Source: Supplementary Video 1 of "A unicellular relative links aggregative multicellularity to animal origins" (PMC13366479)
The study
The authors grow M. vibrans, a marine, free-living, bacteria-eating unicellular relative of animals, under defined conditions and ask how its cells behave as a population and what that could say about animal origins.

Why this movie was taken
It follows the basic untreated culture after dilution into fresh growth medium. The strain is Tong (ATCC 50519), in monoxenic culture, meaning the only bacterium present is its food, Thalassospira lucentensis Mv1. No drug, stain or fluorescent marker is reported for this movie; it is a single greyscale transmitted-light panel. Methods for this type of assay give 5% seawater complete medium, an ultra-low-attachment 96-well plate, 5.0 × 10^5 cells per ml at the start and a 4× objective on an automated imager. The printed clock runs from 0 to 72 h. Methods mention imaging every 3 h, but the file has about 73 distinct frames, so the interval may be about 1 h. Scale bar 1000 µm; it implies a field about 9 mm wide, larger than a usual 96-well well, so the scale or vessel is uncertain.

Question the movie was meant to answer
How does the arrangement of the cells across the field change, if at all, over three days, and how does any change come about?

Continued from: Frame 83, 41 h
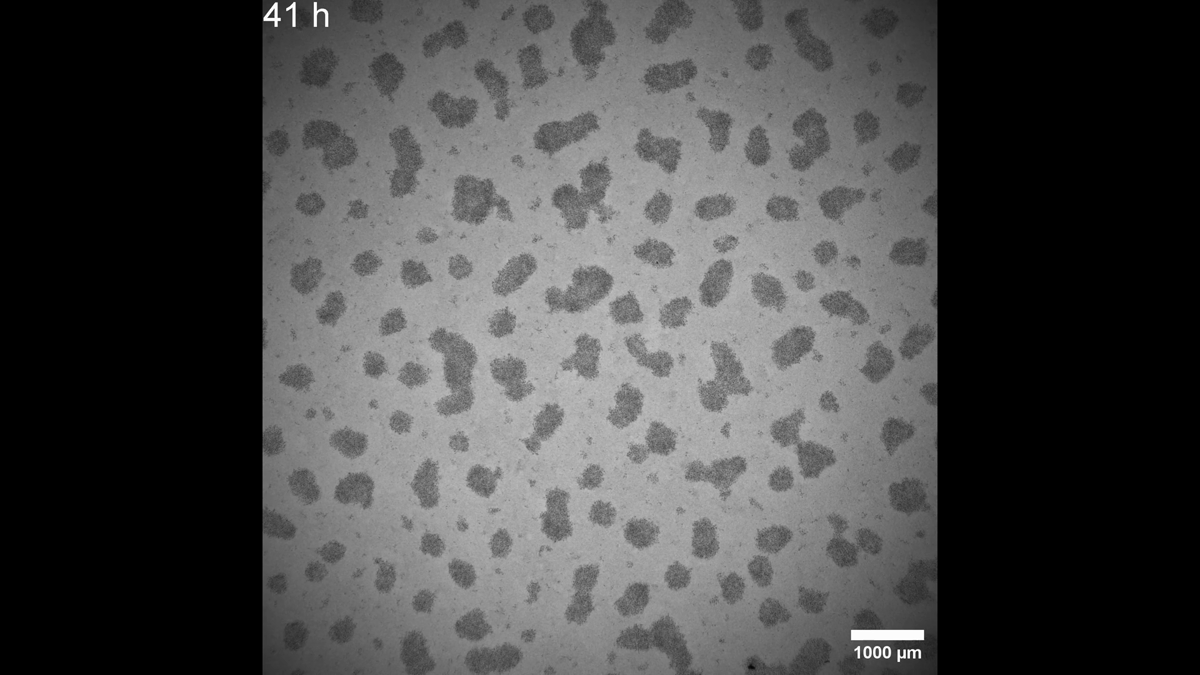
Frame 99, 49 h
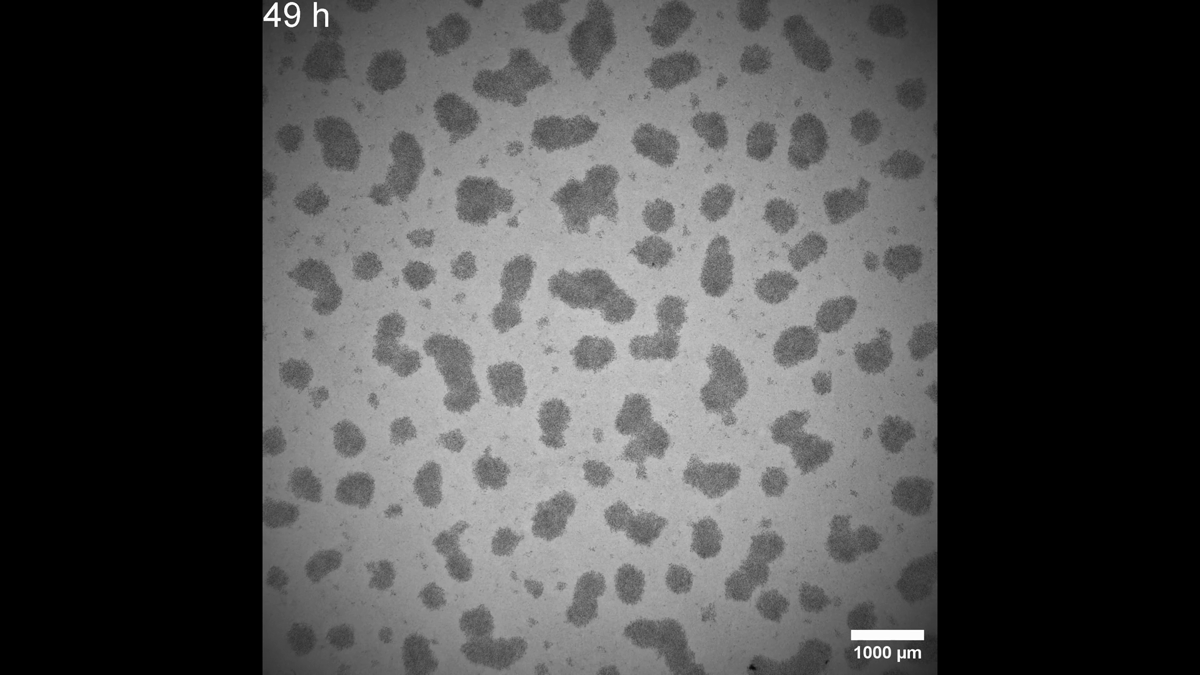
The aggregates continue to coarsen by local fusion, though joining is already less frequent than before 41 h. Outlines become smoother on average, while the newest or largest unions keep a neck or bend. The central oval captures its compact neighbour by 43 h, yet the joint remains visible at 49 h. A bar-shaped aggregate meets a round one by about 45 h and is still pinched four hours later. Smaller joins relax sooner: a two-lobed clump becomes nearly rectangular by 46 h, and a kinked pair smooths into an oval. The large bent aggregate straightens but stays long through all eight hours, so "several hours" underestimated reshaping for large bodies. This size dependence fits a viscous, adhesive cell mass, although cell rearrangement itself is unresolved.

Growth continues beside fusion. Aggregates that join no other large body widen by about 15% in eight hours, and their centres are now slightly darker than their margins, so they are probably thickening too. Division is the likely source.

Encounters probably depend on whole aggregates shifting and turning, and on their margins spreading as they grow. One oval swings to a new tilt and ends almost touching its neighbour, while two upper clumps collide after 47 h. Directions differ locally, arguing against uniform drift. Small clusters persist in the clearings, perhaps replenished by shed or dividing cells.

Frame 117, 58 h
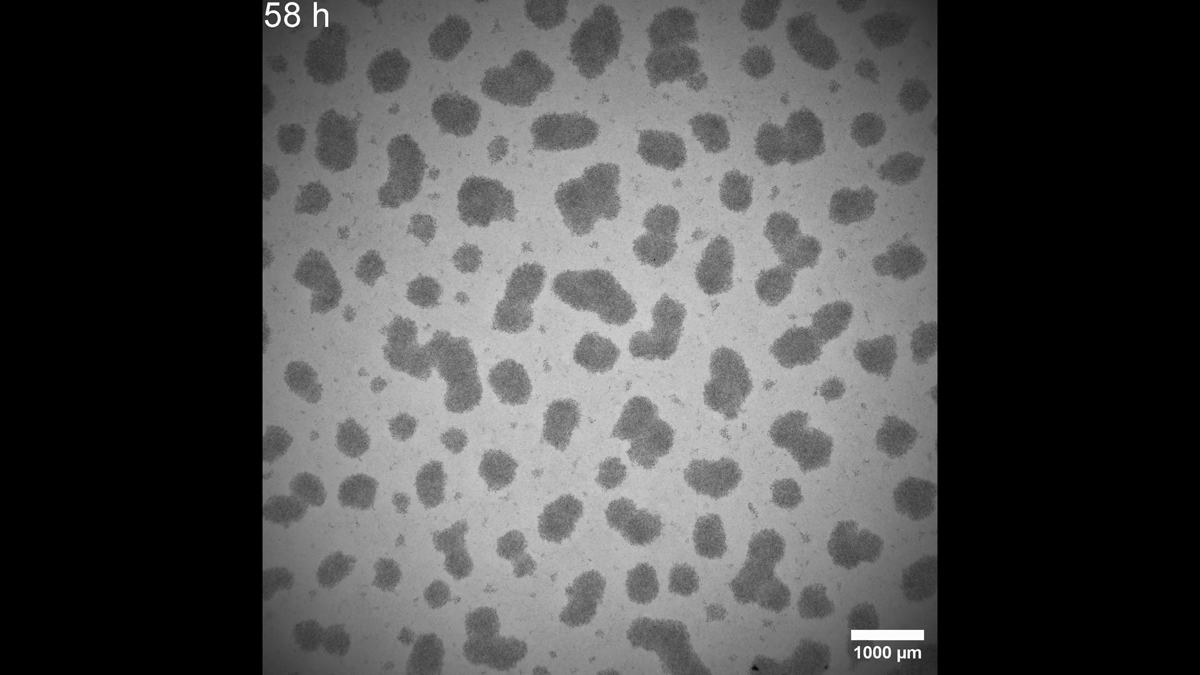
The aggregates fuse less and less often, but several new unions keep their waists for hours, as most other outlines go on smoothing. Two small central bodies touch by about 50 h and still have a waist at 58 h. To their right, three separate bodies meet between 53 and 55 h and remain a necked chain, while left of centre a bent clump and a long one touch by 50 h and are joined into a zigzag by 51 h.

Older joints continue to smooth: the many-armed central aggregate partly fills its notches, and its elongated neighbour loses its constriction. The cell masses therefore still rearrange, but the lasting waist in the small pair suggests that size alone does not set the rate, as the last note implied. Tighter adhesion, secreted matrix or weaker cell motility as food declines could stiffen them; these are guesses.

Most unions close short gaps, with ragged edges meeting first, so encounters remain local. Whole aggregates now shift more slowly relative to one another, while unfused ones still widen by about 13% in nine hours. Growth, probably by division, is thus becoming a larger part of enlargement as fusion declines. Small clusters persist in the clearings.

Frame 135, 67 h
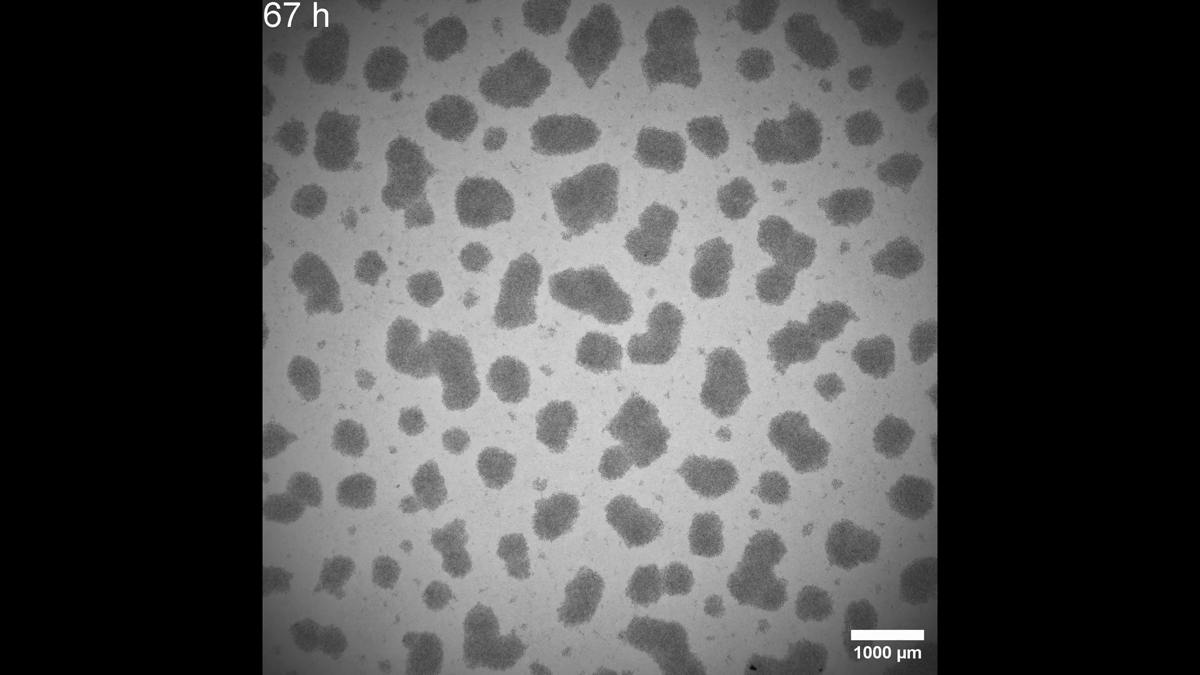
The aggregates now spend more of their time growing and reshaping than joining: new fusions are few, and older joints keep relaxing. The many-armed central aggregate fills its notches into one broad mass, the bar-shaped body to its lower left loses its waist, and a notched pair on the right becomes an oval. Even the small central pair softens to a shallow one-sided notch, which weakens the last note's suggestion that the masses are stiffening. Yet the zigzag and the three-body chain barely change, so relaxation is uneven, perhaps reflecting size, contact width or local grip on the floor.

The joins that do occur close short gaps. A small round body touches a notched aggregate by 61 h and is still necked at 67 h, and two lower neighbours meet around 64-65 h. Larger bodies also capture small clusters at their edges. Fusion has probably slowed because the aggregates hardly move: the typical gap to the nearest neighbour has not widened, but whole bodies shift less per hour than before. Greater mass, firmer contact with the floor or less cell motility could explain this; loss of adhesion seems less likely, since contacts hold.

Unfused aggregates still widen by about 7% in nine hours, roughly half the earlier gain, so growth is slowing as well.

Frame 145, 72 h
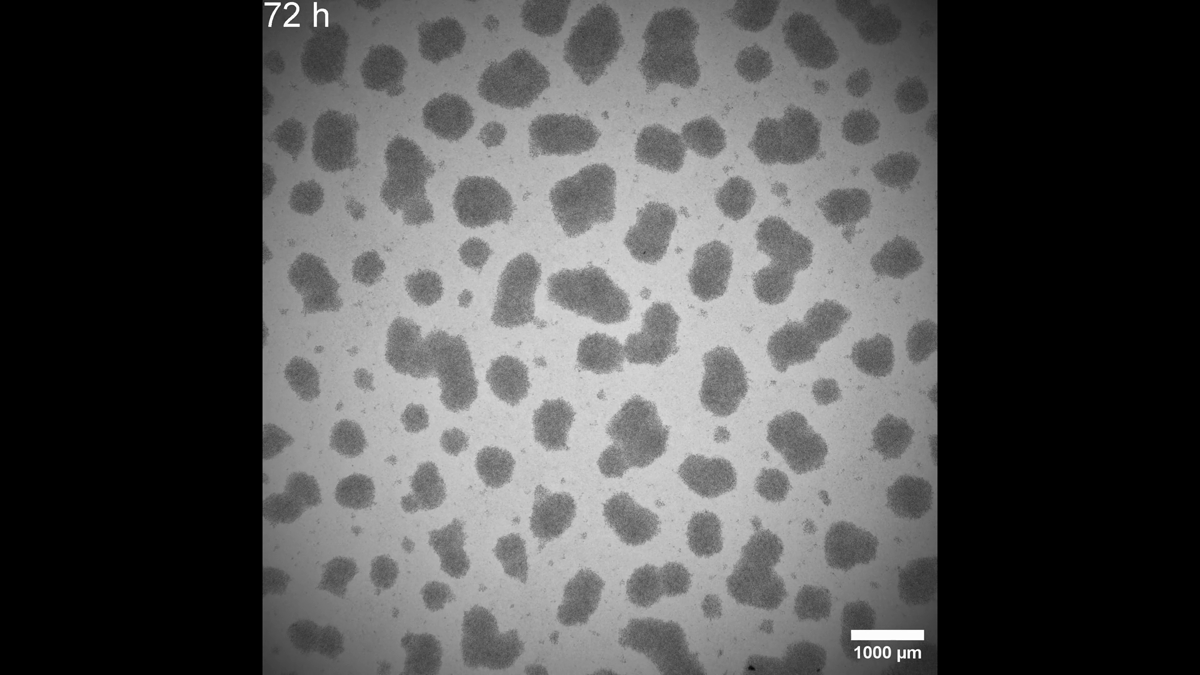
The aggregates remain in slow coarsening through 72 h, reshaping older joints while a few near neighbours make contact. The notched body above centre becomes almost oval, the three-body chain fills its upper waist but keeps its lower notch, and a tapered aggregate near the top draws in its tip. The zigzag and the small lobe on the many-armed mass still keep their necks, so relaxation is uneven but has not stopped.

The central oval reaches its bent neighbour after hours across a narrow gap: a thin fuzzy strand spans the gap at 68-69 h and thickens into a narrow neck by 72 h, and two upper bodies also come to touch. A small cluster below centre is caught by a larger aggregate at 71-72 h and stays as a corner, so capture continues. Edge cells probably bridge such gaps first, by motility, microvilli or simple outgrowth, although slight drift of whole bodies also works.

Unfused aggregates scarcely widen in these last five hours, so growth has nearly levelled off, perhaps as food runs down. Over three days, a scattered population has become many separate, broad cell masses through aggregation, local fusion and growth within the aggregates, probably by division, and no common centre forms.

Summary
*Ministeria vibrans* cells form aggregates by sticking to neighbours, and these aggregates then fuse and grow. At 0 h small bodies lie scattered across the floor. By 3-5 h far more have appeared, probably largely by settling, and have joined into loose, ragged clumps that still shift. Between 5 and 7 h the clumps become fixed in place, and from about 11 to 19 h they fade where they lie, probably through bacterial haze or spreading of cells. At 20-21 h the pattern lets go, first on one side and then everywhere, and regroups into granular clumps; hundreds remain by 25 h. Neighbours then merge: contact takes an hour or two, while smoothing takes many hours. Fusion is commonest before about 41 h and declines steadily as the aggregates move less, until only a few new contacts form by 72 h. Meanwhile the aggregates widen and darken even without fusing, and this growth also slows. Adhesion, cell rearrangement and division are the likely causes, but single cells and molecules are not resolved.

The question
The movie answers the first part clearly: a scattered population becomes many separate, compact aggregates, as 0, 25, 49 and 72 h show. It answers how in part. Regrouping at 20-21 h is too fast for division, and the authors' aphidicolin-treated culture, with DNA replication blocked, regroups at the same stage. Division is therefore not needed to form aggregates. Traceable unions show that local fusion then enlarges them, with no common centre. Growth matters too: total visible material more than doubles from 25 to 72 h, and aggregates that met no other large body still widened by about a quarter from 49 to 72 h. In the treated culture, followed to 36 h, material does not increase and clumps stay small and ragged. Aggregation followed by growth within aggregates fits best. The movie cannot show whether cells first meet by swimming, crawling or fluid movement. Light blocked is only a proxy for cell number, the drug may have side effects, and the scale is uncertain.

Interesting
First, clustering happens twice, with a fixed phase between. Clumps that kept their places for twelve hours release within about two, in a front, at about the time the medium stops dimming and begins to clear. Bacterial food may rise until then and be eaten down afterwards, making food or density a possible cue. I am confident of the release, less so of the cue, because illumination could drift. High-magnification imaging of labelled cells, with varied cell density and bacterial supply, would test this.

Second, joints relax at uneven rates: the many-armed central mass largely rounds, while the zigzag keeps its necks to 72 h. Aggregates may differ in cell mobility, matrix or grip on the floor. I am confident of the difference, not of its cause. Tracking mixed two-label aggregates, with actin inhibitors and matrix stains, would separate these.

Third, fusion declines although the gaps between aggregates do not widen. Whole bodies slow several-fold between about 30 and 70 h, while their centres become darker than their margins, suggesting that flat masses thicken. Mass, grip on the floor or falling motility could hold them. Confidence is moderate, since transmitted light measures thickness poorly and clearing medium alters contrast. Confocal sections, and culture with gentle rotation or fresh bacteria, would test it.

